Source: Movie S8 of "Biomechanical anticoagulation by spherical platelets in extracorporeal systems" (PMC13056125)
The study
The authors treat blood platelets with colchicine, which binds tubulin and inhibits microtubule polymerization, to change them from discs to spheres. They study how platelet shape affects motion along surfaces, activation and clotting in blood-contacting devices such as dialyzers.

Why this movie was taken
It follows platelet shape once colchicine is cleared. Freely suspended platelets, previously made spherical with colchicine, are watched continuously in a fixed field of view on an inverted microscope. In the related assay, platelets were resuspended in PBS to remove the drug and kept at 37 °C for 60 min; whether the movie used exactly these conditions is not stated. Single panel, apparently transmitted light, with no visible fluorescent marker; the black side bars are only padding. Playback is 150× real speed. No clock, scale bar or labels are visible in the first and last frames, and the frame interval is not given. The platelet donor species is not stated for this movie (the paper uses human and porcine blood). The clumped material and large dark object are not identified.

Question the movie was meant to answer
What happens, if anything, to the shape of individual platelets over time after colchicine is removed?

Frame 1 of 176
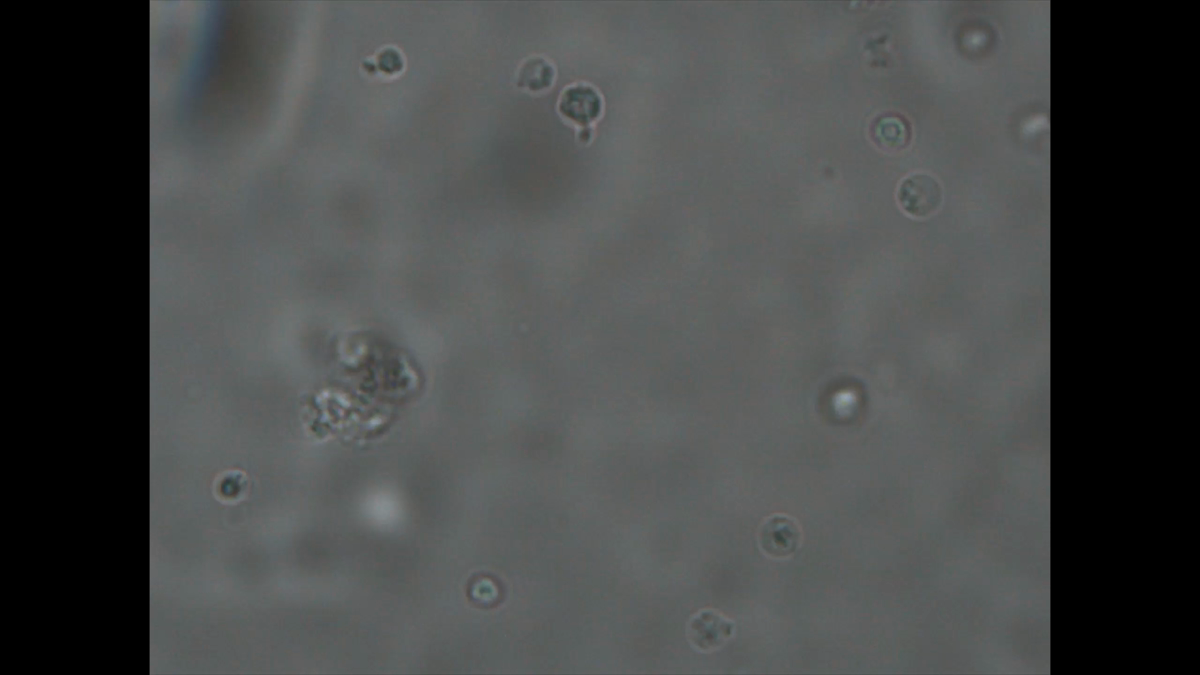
Platelets are small, anucleate cells that normally circulate as thin discs. In resting platelets, a coil of microtubules called the marginal band presses outward around the rim against a contractile actin–spectrin cortex, and that balance keeps the cell flat. The coil contains growing, turning-over microtubules (PMC11285727), so colchicine, which binds tubulin dimers and blocks polymerization, lets it disassemble; cortical tension then rounds the cell up. The experiment asks whether, once the drug is cleared, platelets rebuild a band and flatten again. Rounding by cold is reversible (PMC11285727), but colchicine's block is described as effectively irreversible in HeLa cells (PMC8100514). The platelet-enriched β1-tubulin has a divergent colchicine pocket (PMC10216767), so how fast washing frees platelet tubulin is uncertain.

At the start, the well-focused single platelets mostly have round outlines with dark, granular interiors, probably granules and other organelles, and none is clearly a thin edge-on disc. This fits the spherical state, but a disc seen face-on also looks round, so rotation or side views will be needed to tell them apart. Long filopodia are not evident, giving no clear sign of full activation. Two platelets carry a small rounded body, which could be a bleb, a fragment or an adhering neighbour. The granular clump may be aggregated platelets or another cell type, and should not be used to judge single-cell shape. The microtubules themselves are unlabelled, so only cell shape can report on them.

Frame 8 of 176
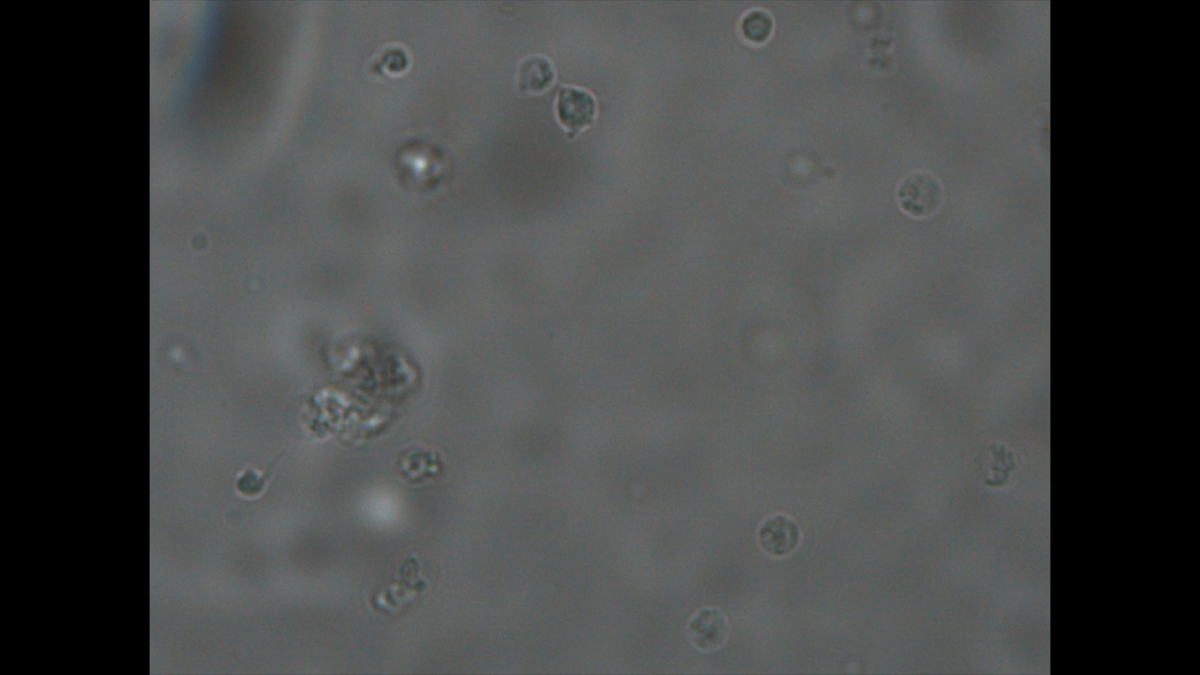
Some platelets are changing their outline, but not by flattening into discs. The platelet that carried a small stalked body now has it drawn in to a short point, and its own edge has become angular, with a second corner facing its neighbour. The small platelet below the clump has shifted slightly and now bears a thin, straight process longer than its body, the first likely filopodium. Such protrusions are built by actin bundles and do not need a marginal band, so they suggest cortical remodelling or early activation, perhaps on contact with glass. A membrane tether pulled from an adhesion would look similar.

Several other platelets stay round and in place, so they have probably settled on or stuck to the coverslip. Others drift in and out of the focal plane, and their changed appearance is not evidence of a shape change. No persistent cell shows a convincing disc profile. The picture refreshes only in steps, so the speed of these changes cannot be judged.

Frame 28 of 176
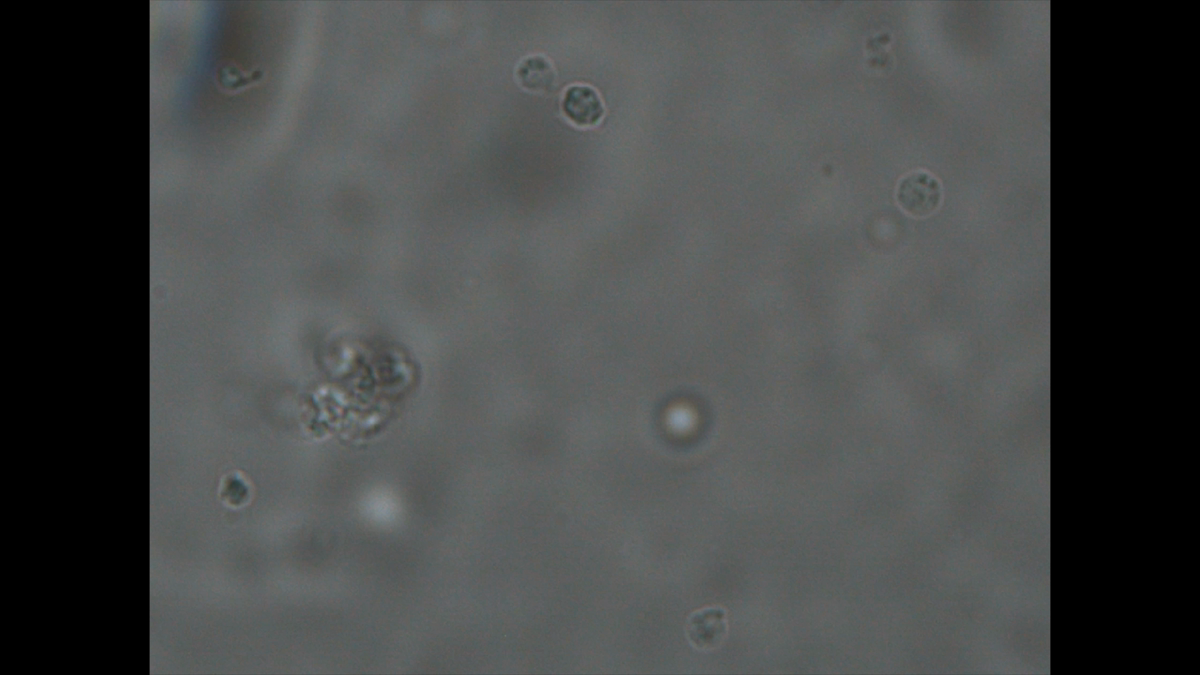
The angular platelet near the top has lost its projections and rounded up again, so its earlier corners were not the start of a return to a disc. It first stretched a process toward its neighbour while the knob on its opposite side shrank. That process then shortened to a thin spur and disappeared, leaving a compact, nearly circular outline. Actin protrusions probably collapsed and actomyosin tension pulled the membrane in, with no strong marginal band to resist. Rotation could also hide a process or show a disc face-on, so the outline alone does not prove a sphere.

The small platelet below the clump lost its long process early and stays compact, so this was a transient filopodium or tether rather than sustained activation. The neighbour of the rounded cell and the large platelet to its right remain round. Several platelets I suggested had settled or stuck have since left their positions, so they were at most loosely held. Convincing disc recovery is still absent.

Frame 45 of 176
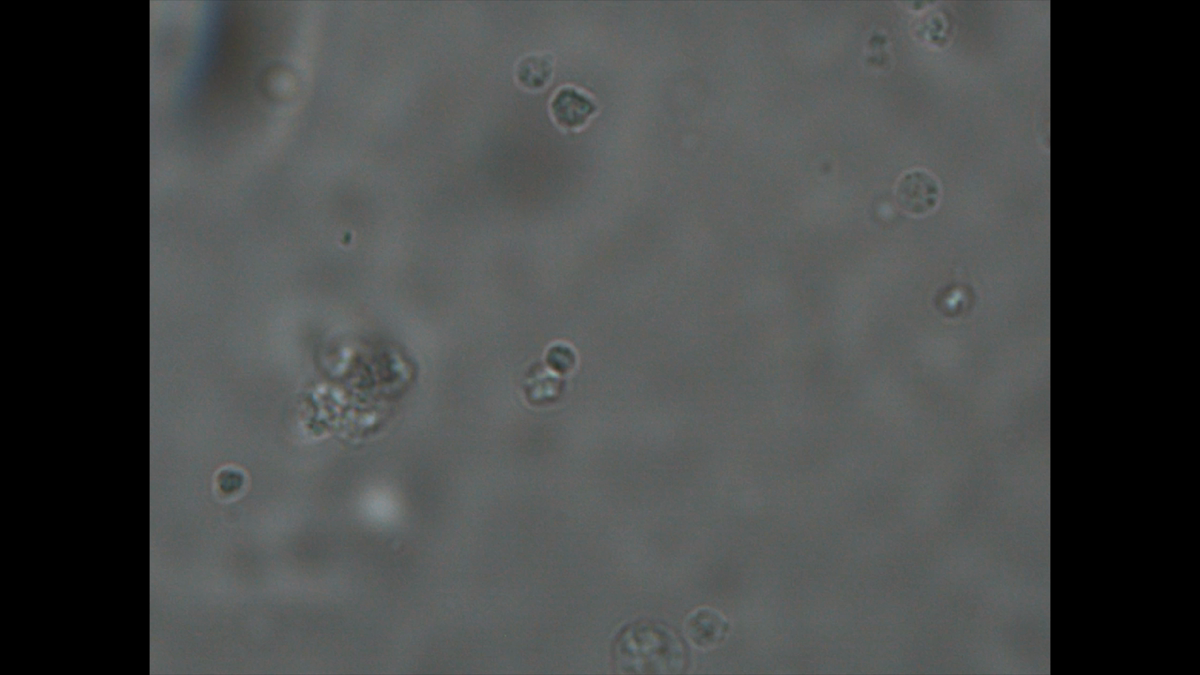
The platelet near the top is cycling between rounded and protrusive states rather than progressing toward a disc. From a compact outline it put out a short, knob-tipped process on the side away from its neighbour. The process shrank to a small bud, the cell became nearly round again, and it now has a new angular corner. The rounding I described last time was therefore a pause, not an endpoint. Repeated local actin protrusion or blebbing, followed by actomyosin retraction, probably drives this; rotation could account for part of it. The platelet at the bottom also briefly shows small knobs and a corner before rounding again.

The large platelet to the right gives the rotation test the question needs. Its granules take up a new arrangement in every new picture, more than spinning within the image plane would produce, yet its outline stays within about 2% of a circle. A tumbling disc would show narrow profiles, so this cell is probably a true sphere, unless its granules are moving inside a still cell. The bottom platelet keeps its granule pattern in place, so it is probably held. The neighbour keeps a broadly round outline. The newly arrived pair and the large granular cell at the bottom have no followed history, so they say nothing about recovery. No followed platelet shows a clear disc profile.

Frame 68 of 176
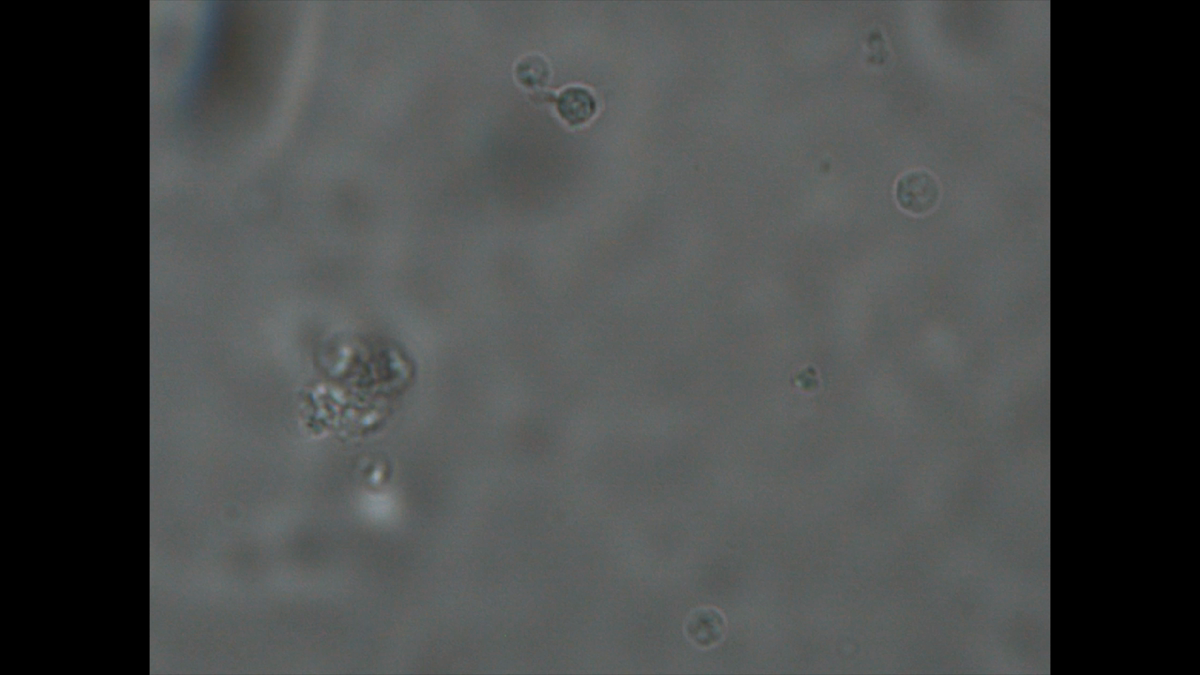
The platelet near the top keeps remodelling locally without flattening. Its corner is lost, then it extends a knob-tipped process from the underside that persists through several views. By the end that process is gone, the body is nearly round, and a process reaches toward the neighbour instead. Actin-driven protrusion and actomyosin retraction at new sites would explain this, but the cell could also have rolled and carried the same process round. Neither requires a rebuilt marginal band.

The small platelet below the clump becomes pointed and briefly extends a short process before compacting and leaving its position. I earlier took its single process as an isolated event; its cortex evidently can still protrude. The bottom platelet again forms small knobs and corners, then rounds up, while the large platelet to the right stays circular.

A few passing cells look narrow or oval, which could be tilted discs, but they have no followed history. No followed platelet shows lasting disc recovery.

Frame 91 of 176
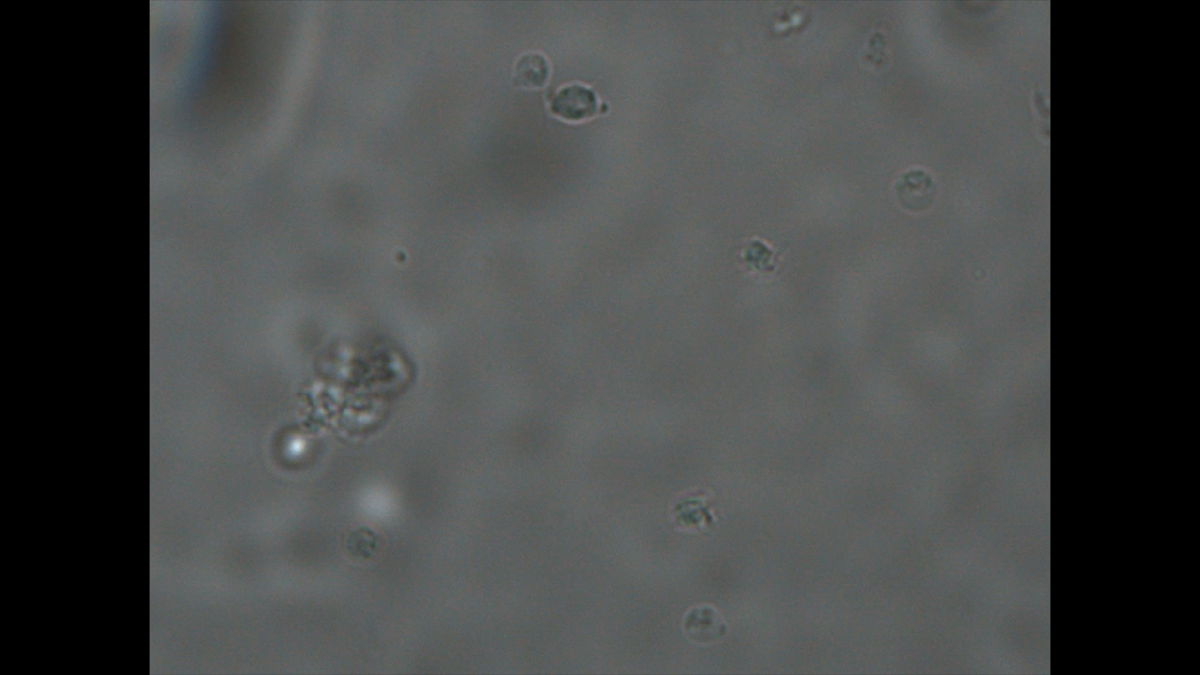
The platelet near the top still remodels without settling into a disc, but its body now stretches along with its processes. The process reaching its neighbour persists briefly, then is gone and leaves a compact, slightly angular cell. A small spur next appears on the opposite side and becomes a dark knob, and the body ends up lens-shaped, drawn out between the knob and a point facing the neighbour. A tilted disc could look oval, but the pointed ends favour actin-driven protrusion, or tension between two attachments, over an intact marginal band. Only a lasting, smooth narrow profile would argue for disc recovery.

The bottom platelet again becomes angular and then rounds up, so its cortex also relaxes back. The neighbour and the large platelet to the right stay broadly round, apart from brief roughening of the latter. Several newcomers have irregular, knobby edges and one is elongated; they may be activated, paired or tilted, but their earlier shapes are unknown. A cell beside the clump soon leaves, showing no lasting capture.

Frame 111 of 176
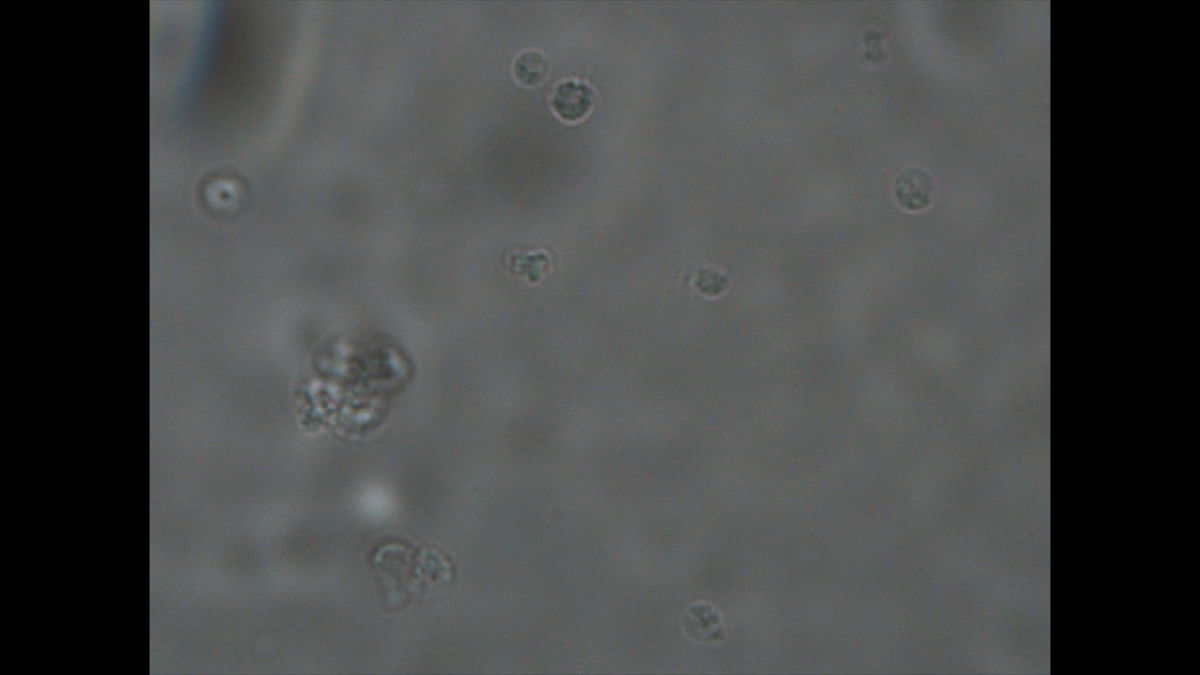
The platelet near the top has again relaxed to a rounded form, so its lens shape was transient and not the start of a lasting disc. While its side knob dwindles to a spur and the body shortens, a thin process appears on the underside. This becomes knob-tipped, then is gone, leaving a nearly circular body with very fine points just visible along its upper edge. Actin is probably still pushing out processes that cortical contraction draws back. Because one process faded as another appeared about a quarter-turn away, rolling could account for part of the sequence.

The neighbour, the large platelet to the right and the bottom platelet stay broadly round. A cell at the top right keeps a narrow, two-lobed profile throughout, but its waist suggests joined bodies or a deformed platelet more than a smooth edge-on disc. The curved cell near the clump and the folded, pale cell with a granular partner are new arrivals, so neither shows recovery. Passing cells still leave the clump without lasting attachment.

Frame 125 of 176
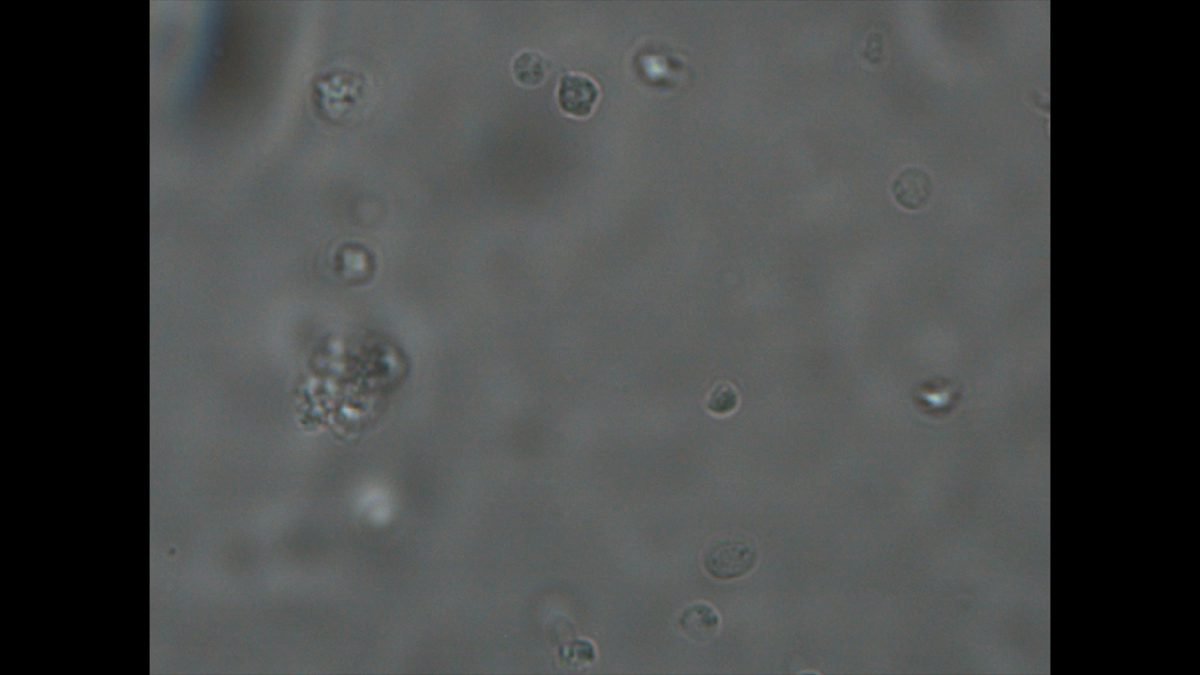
The platelet near the top stays compact, but its cortex has not gone quiet. Very fine hair-like processes stand up from its upper edge, and in the next picture a single thin, straight spike points away from the body. The hairs are then lost and the outline turns polygonal, with a blunt corner and a small speck facing the neighbour. Thin actin bundles probably formed and collapsed, and uneven cortical tension or local attachments could pull the edge into corners. A rebuilt marginal band should instead give a smooth rim.

The bottom platelet again grows knobs and a corner, then rounds up. The neighbour and the large platelet to the right stay broadly round, though the latter's granules look fainter, perhaps from focus or rotation. The top-right cell alternates between two-lobed and narrower profiles, as a tumbling deformed cell might.

Among the passing cells, one is spiky and one long-tailed, suggesting activation or tethering. A smooth oval cell above the bottom platelet could be a tilted disc, but it has no followed history.

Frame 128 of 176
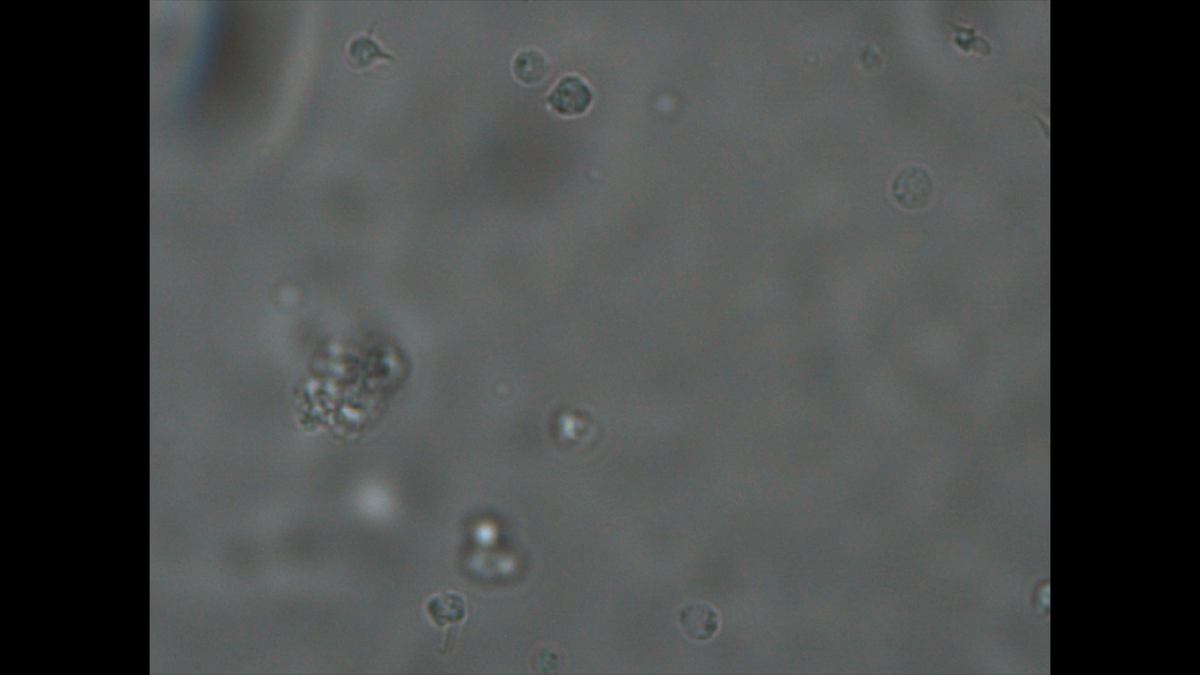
The platelet near the top still has an unevenly tensioned cortex and shows no sign of smoothing into a disc. Its polygonal body has shifted slightly, and a short, blunt process now projects from the side below its neighbour, where there was only a corner before. Local actin protrusion or a small bleb probably produced it, although a slight roll could have brought an existing process into profile.

The bottom platelet and the large one to the right stay round. The latter's granules are distinct again, so their earlier fading was probably focus or rotation rather than granule loss. The top-right cell now looks small and more rounded, which could be tumbling.

The smooth oval cell has gone after a single view, so its possible disc shape cannot be tested. Among the newcomers, one near the large dark object has several pointed processes and another, low in the field, trails a long one. These resemble activated platelets with filopodia, but their histories are unknown.

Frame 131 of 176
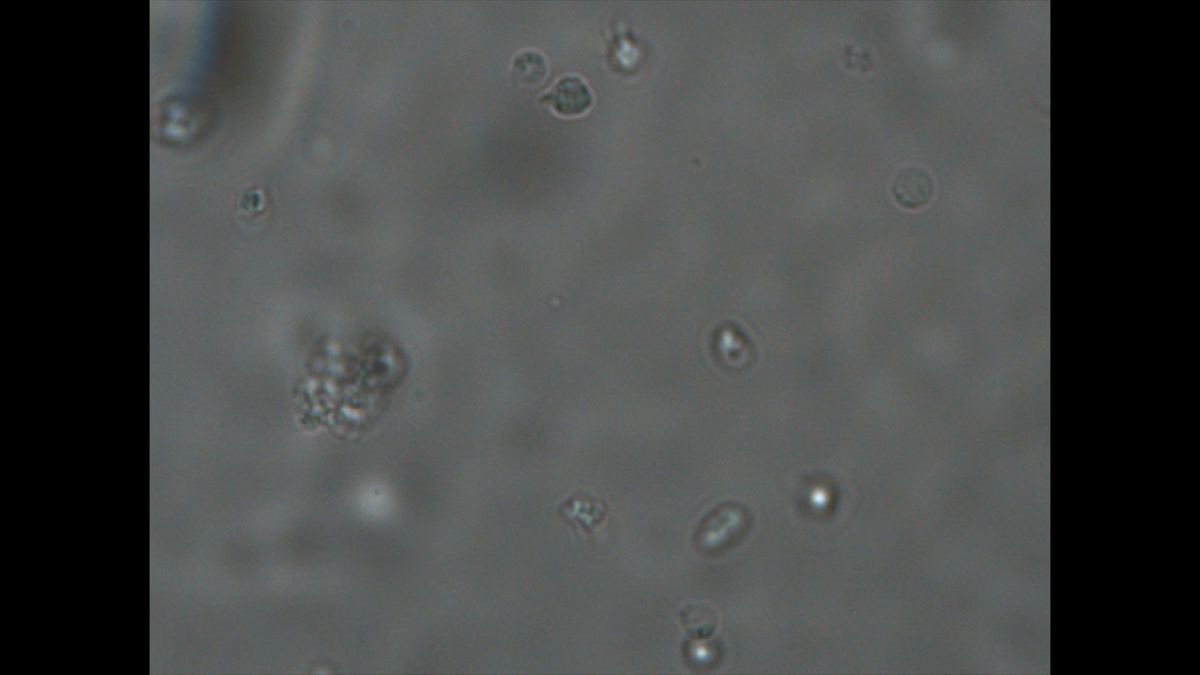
The platelet near the top is lengthening its existing protrusion rather than flattening. The short, blunt process below its neighbour is now longer and darker with a narrow tip, while the body keeps its place and its slightly angular outline. Growth from the same site fits continued actin assembly better than a new bleb, though a small roll could also bring more of the process into profile. The change appears in a single refresh, so its speed is unknown.

The neighbour and the large platelet to the right stay round. The latter's granules are faint again, supporting focus or rotation as the cause. A bright, out-of-focus cell now overlaps the lower edge of the bottom platelet, so its outline cannot be judged, and overlap does not prove adhesion. The top-right cell now looks lobed and has shifted slightly, consistent with a loosely held, tumbling cell.

Among the newcomers, a smooth oval cell could be a tilted disc, and another bears fine processes suggesting activation. Neither has a followed history, so neither demonstrates recovery.

